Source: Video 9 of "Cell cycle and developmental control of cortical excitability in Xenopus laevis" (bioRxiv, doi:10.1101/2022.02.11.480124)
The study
The authors film frog oocytes, activated eggs and early embryos, mostly with a fluorescent F-actin probe, and measure how activity at the cell cortex behaves over the cell cycle and early development.

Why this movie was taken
It follows the surface of a whole embryo to provide visible timing marks for the cell cycle. One Xenopus laevis embryo is filmed through its first mitosis under a dissecting microscope (a phone camera mounted on a stereomicroscope). No drug treatment is mentioned for it. There is no fluorescent marker: grey level reflects the natural pigment of the animal hemisphere, darker where pigment is denser. Left: the embryo. Right: a kymograph from a strip of the image, black at first and filled in as the movie plays; the strip is not marked in the frames shown, and its horizontal axis appears to be time. The clock is min:sec, from 00:00 to 37:05; 90 frames, about 25 s apart. Scale bar 300 µm.

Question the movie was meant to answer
Does the pigmentation or shape of the embryo surface change during the first mitosis, and if so when, where and in what pattern?

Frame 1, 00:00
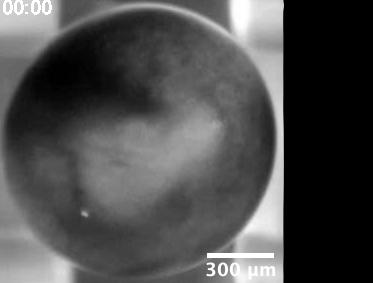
This is a single giant cell, the undivided Xenopus embryo, about 1.2 mm across. Beneath its plasma membrane lies a thin actomyosin cortex, and in the animal hemisphere pigment granules are packed in and just under that layer. Granules crowd together where the cortex contracts and spread apart where it relaxes, so pigment density is a natural, if indirect, readout of cortical mechanics; granules can also move deeper or be carried by cytoplasmic flow.

From other work, Cdk1–cyclin B activity rises as the cell enters mitosis and falls at exit, and its fronts cross this huge cytoplasm over minutes. The cortex responds through Rho and actomyosin, producing surface contraction waves of relaxation and then contraction, before asters position the cleavage furrow. The movie asks whether such changes accompany the first mitosis, and when and where they occur.

For now the embryo is still one cell: its outline is smooth and nearly circular, with no furrow or indentation. Its pigment is already uneven, dense on one flank and sparser in a broad, irregular central patch, although uneven lighting may add to that contrast. One still frame cannot show whether this pattern is moving, nor fix the mitotic stage; the embryo is probably before cleavage, and the kymograph is still empty.

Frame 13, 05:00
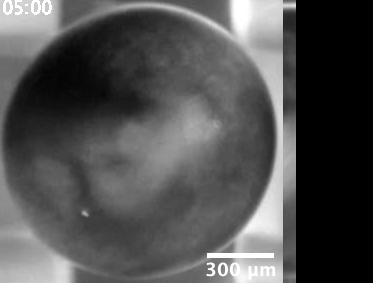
The embryo's pigmented surface is slowly twisting and drawing inward while the cell's shape holds. Pigment landmarks circle the animal centre counterclockwise, seen from outside, at about 1 to 2° per minute, and at first also converge on it at about 4 µm per minute. The sparse central patch shrinks and darkens, a small pigmented spot within it enlarges, and the streak separating it from the smaller pale area widens. Most of this happens in the first four minutes; by 05:00 the darkening and convergence near the centre have stalled.

Probably the actomyosin cortex is contracting with a handed twist, crowding its granules. In worm zygotes the actomyosin cortex does generate such torque (PMC4269833). The whole egg could also be turning inside its envelope, but the centre turns faster than the margin, so the surface must be shearing as well. Two bright specks stay put while pigment passes beneath them; they probably lie on the envelope, so they cannot show whether the cell moves.

No travelling band with a clear front is visible yet. The outline stays smooth and round, without a furrow, so cortical tension has not visibly deformed the whole cell.

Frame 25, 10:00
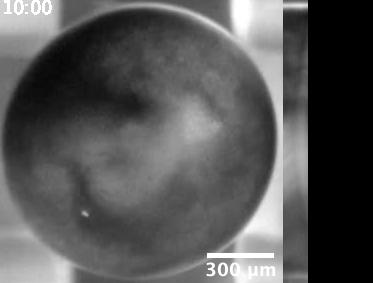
The embryo is now launching surface contraction waves from its animal centre. Just after 05:00 the pigment there begins to thin, first as a disc and then as a ring that widens at about 65 to 70 µm per minute in this view and reaches roughly 400 µm from the centre by 10:00. From about 08:00 the centre darkens again behind it. The uneven resting pigment hides this in single frames: the central patch invades the dense flank's edge and the mottled area lightens as the ring passes through them.

The cortex probably relaxes in the pale zone. The earlier twist and inward drift stop first near the centre and then farther out as the ring passes, and pigment spreads slightly outward there; after about 08:20 it converges again near the centre, as contraction would produce. In other work a relaxation wave accompanies entry into M-phase and a contraction wave follows at exit (PMC5636809), and mitotic waves in frog egg extract travel at a similar 60 µm per minute (PMC7755385). That makes this pair a likely mitotic marker, although Cdk1 is not seen here.

The outline stays smooth and round, with no furrow, so cytokinesis has not visibly begun.

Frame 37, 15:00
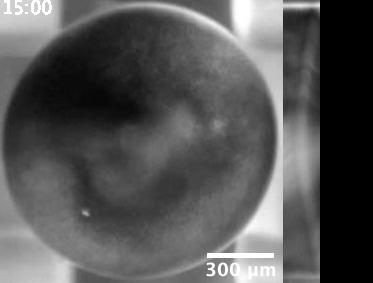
The embryo now carries two nested waves outward from the animal centre: a pale ring of probable cortical relaxation, and a dark contracting zone about four and a half minutes behind it. Both fronts travel at nearly 70 µm per minute. The pale ring becomes most obvious as crescents inside the margin and also crosses the densely pigmented flank, where its contrast is low. It reaches one side a couple of minutes before the opposite one, largely because it began about 50 µm off the centre of the visible disc. In the kymograph it appears as pale streaks diverging toward both edges.

Behind the pale ring the cortex really does draw together. Pigment landmarks move inward, fastest at about 14 µm per minute, while the fronts move outward past them, so a change of mechanical state is travelling rather than the granules themselves. The central sparse patch narrows and darkens as granules crowd in. Simultaneous lightening and darkening, with a steady background, argues against an exposure change.

Relaxation followed by contraction is the order other work assigns to mitotic entry and exit (PMC5636809), but pigment alone cannot confirm the stage here. The outline stays nearly round, with no furrow.

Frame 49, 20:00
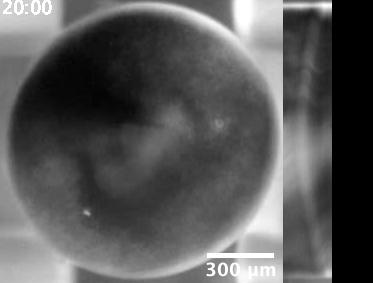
The contraction wave is running off the visible animal surface, leaving a denser pigmented cortex behind it. The pale crescents near the margin spread to the edge and mostly fade, and the kymograph streaks reach the embryo's edges. Inward movement of the pigment, about 8 to 12 µm per minute at the start of this interval, falls to about 2 µm per minute by its end, so the broad contraction is largely finished.

The pigmented margin also retreats by about 20 to 50 µm on several flanks, including opposite ones, and the pale rim widens around much of the cell. The outermost outline hardly moves. Probably the contracting cortex pulls the pigmented cap toward the animal centre and rounds the cell up, although that outer line may be the envelope and a focus change could contribute.

From about 19:30 a fine dark line begins to cut into the central pale patch, extending from the edge of the dense pigment. This is probably the first surface sign of the cleavage furrow, where cortex starts to gather in a narrow band. The outline is not yet notched, so ingression has not visibly begun.

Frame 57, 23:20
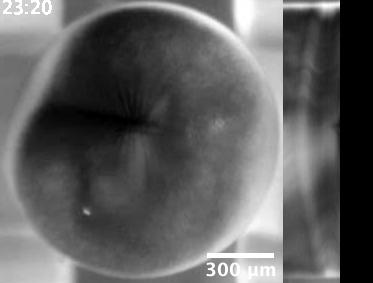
The embryo has begun to divide visibly: a cleavage furrow now cuts into the animal surface. The fine dark line across the pale patch sharpens, and by about 20:50 faint creases appear beside it in the dense pigment, becoming clear at 21:15. The line then darkens toward the pigmented flank, which flattens and indents by roughly 130 µm, fastest after 22:05. It barely extends the other way, so the furrow is still lopsided, though dense pigment could have hidden its earliest stage.

In other work, signals from the spindle direct an equatorial array of F-actin and myosin to assemble and constrict (PMC9206115). The creases fanning out across the line, and the pale patch drawn into streaks toward it, fit cortex being pulled into such a band. The pigmented surface also retreats on the opposite flank, leaving a pale rim that may be the fluid space under the envelope or less pigmented cell surface.

The dark line appeared about 11 minutes after the contraction wave left the animal centre. In Xenopus embryos cyclin begins to rise again about 10 minutes before cleavage, as the first mitosis ends (PMC3921120), so the timing favours, without proving, a link between the contraction wave and mitotic exit.

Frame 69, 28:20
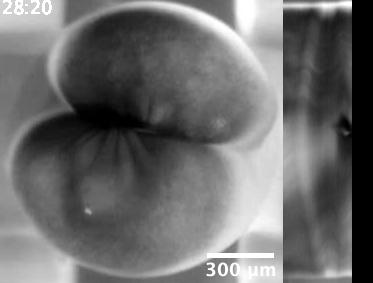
The furrow now spans the visible animal surface and partitions the embryo into two unequal-looking blastomeres, although the tilted view may exaggerate the inequality. It reaches the less pigmented flank by about 24:10. Both ends deepen rapidly until roughly 25:50; on the pigmented flank the notch then creeps in until about 27:00 and backs out by about 40 µm. This fits an equatorial actomyosin band spreading from an early start on one side, with its pull easing by the end.

The pull reaches well beyond the cut. Between about 25:25 and 27:30, pigment on both blastomeres, even far from the furrow, moves toward it at roughly 7 to 18 µm per minute. Most of the surface pales until about 27:30 and then starts to darken again, probably as cortex stretches and recovers, although light on the rounding cells could contribute. From about 25:00 the creases in one blastomere multiply, and their meeting point shifts toward the pigmented flank as the furrow lips darken and broaden, probably because cortex is folded inward.

From 24:10 a pale line runs along the furrow floor, then mostly disappears. It may be unpigmented new membrane, later hidden as the lips press together, but reflected light could mimic it. A pale fold now emerging beyond one blastomere's pigmented margin suggests that part of the pale rim is less pigmented cell surface. Completion of cytokinesis below cannot be seen.

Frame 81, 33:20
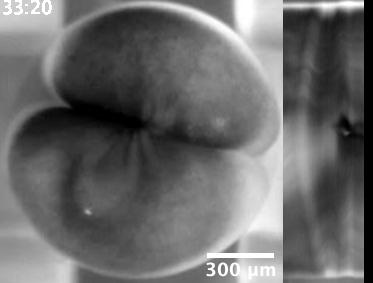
The two blastomeres are settling against each other after the rapid ingression. On the pigmented flank the inner end of the notch moves outward by about 40 µm, mostly before 30:00, while both shoulders bulge outward by about 25 µm, so the notch becomes slightly shallower and the broad dark gap narrows into a seam. Probably the furrow's contractile pull is easing and the new cell surfaces are pressing together, perhaps with adhesion starting, but contact below the surface cannot be seen.

The creases merge and partly fade. Their meeting point moves back toward the embryo's middle by about 100 µm, mostly before 30:50, reversing its earlier drift. Pigment beside the furrow in the second blastomere moves the same way, at up to about 10 µm per minute, while the first blastomere's surface shifts more slowly. The two cells are therefore not simply rolling as one body, and the focus of surface strain is probably relocating as the flank relaxes. Both surfaces darken slightly until about 30:00 and their pigmented margins spread outward, which fits cortex recoiling from the furrow.

On the opposite flank, the second blastomere now shows a rounded pale bulge, distinct by about 30:00, beside the first cell's pale fold. Much of the rim there is therefore less pigmented cell surface, rather than only fluid space. I see no clear new contraction wave.

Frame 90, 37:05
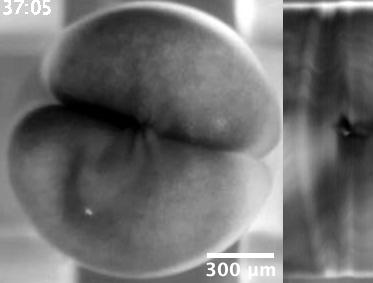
The two blastomeres continue to settle together, and both surfaces now drift slowly toward the furrow. On the pigmented flank, the first cell's shoulder rounds outward by a few tens of µm, so the notch gets shallower and the dark seam extends outward. The seam toward the less pigmented flank becomes cleaner and straighter as nearby folds smooth out. The long creases shorten and fade into a small pucker that keeps its place, so the earlier shift of the strain focus has largely stopped. Pigment in both cells moves toward the furrow at about 5 µm per minute, while most of the surface pales slightly. Residual furrow pull, or early cortical change of the next cycle, could explain this; pigment cannot show adhesion or completion of cytokinesis below.

The kymograph, now full, sums up the cycle: nearly level pigment bands, then pale streaks diverging between about 6 and 18 minutes with darker cortex behind them, then the abrupt furrow at about 22. In this embryo the paired waves clearly precede cleavage, making both useful timing marks, without proving that one triggers the other. Later cycles last about 30 minutes in Xenopus (PMC3921120), so another wave might be due only near the end of the recording; the slow paling here shows no travelling front.

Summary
The Xenopus embryo is one giant cell whose actomyosin cortex carries pigment granules, so pigment density indirectly reports cortical contraction (crowding) and relaxation (spreading). In the first minutes the pigmented surface twisted about the animal centre and drew inward while the cell stayed round. Just after 05:00 a pale ring, probably relaxing cortex, left the animal centre at nearly 70 µm per minute; a darkening, contracting zone followed about four and a half minutes later at the same speed, drawing pigment inward. Both had run off the visible surface by about 18 minutes, as the pigmented margin retreated by about 20 to 50 µm on several flanks. A dark line appeared at about 19:30 and creases at about 20:50. The furrow then indented the pigmented flank first, reached the opposite side by about 24:10 and deepened fastest until about 25:50. Both blastomeres paled until about 27:30 while their cortex was pulled toward the cut. Until the end at 37:05 they settled against each other and the creases faded.

In other work, a relaxation wave accompanies entry into M-phase and a contraction wave follows at exit, and Cdk1 gradients guide the contraction wave through Rho and myosin (PMC5636809). None of these molecules is visible here.

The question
Yes: both pigmentation and shape change, and the movie answers this clearly for surface timing in this one embryo. Pigment changes as a pale ring followed by a dark zone, moving outward over the animal surface, seen by comparing 05:00, 10:00, 15:00 and 20:00 and in the diverging kymograph streaks. The fronts reach one side a couple of minutes later than the other, largely because their origin lies about 50 µm off the centre of the visible disc. The margin's retreat by 20:00 is weaker evidence for shape change, because the outermost outline hardly moves. The large shape change is the lopsided furrow (23:20, 28:20), followed by settling (33:20, 37:05). The cell-cycle meaning is answered only partly: the order fits mitotic entry then exit, but no nuclear, spindle or Cdk1 marker confirms it, and dense pigment, uneven lighting and the single viewpoint hide part of the pattern.

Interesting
First, the pigmented surface twists counterclockwise at 1 to 2° per minute before the waves, faster near the centre, and the twist dies from the centre outward as the pale ring passes. A contracting cortex with handed torque may be switched off by relaxation. I am fairly sure of the motion but not of its cause; turning of the egg in its envelope could contribute. Imaging cortical actin in embryos with mild myosin inhibition would test it.

Second, creases converge on a point that drifts toward the pigmented flank and later returns about 100 µm, while the two cells' surfaces move at different speeds. The focus of furrow tension may shift as ingression ends. I am fairly sure of the drift but not of its cause. Laser cuts beside the furrow, with active Rho and myosin imaging, would test it.

Third, a dark curved pigment streak survives both waves and cleavage, and the surface around it is paler after division. Some granules may be firmly anchored while the cortex relaxes or stretches. Persistence is clear; the explanation is a guess, and lighting on the changed shape could add to the paling. Tracking granules and F-actin together, with mild actin disruption, would test it.

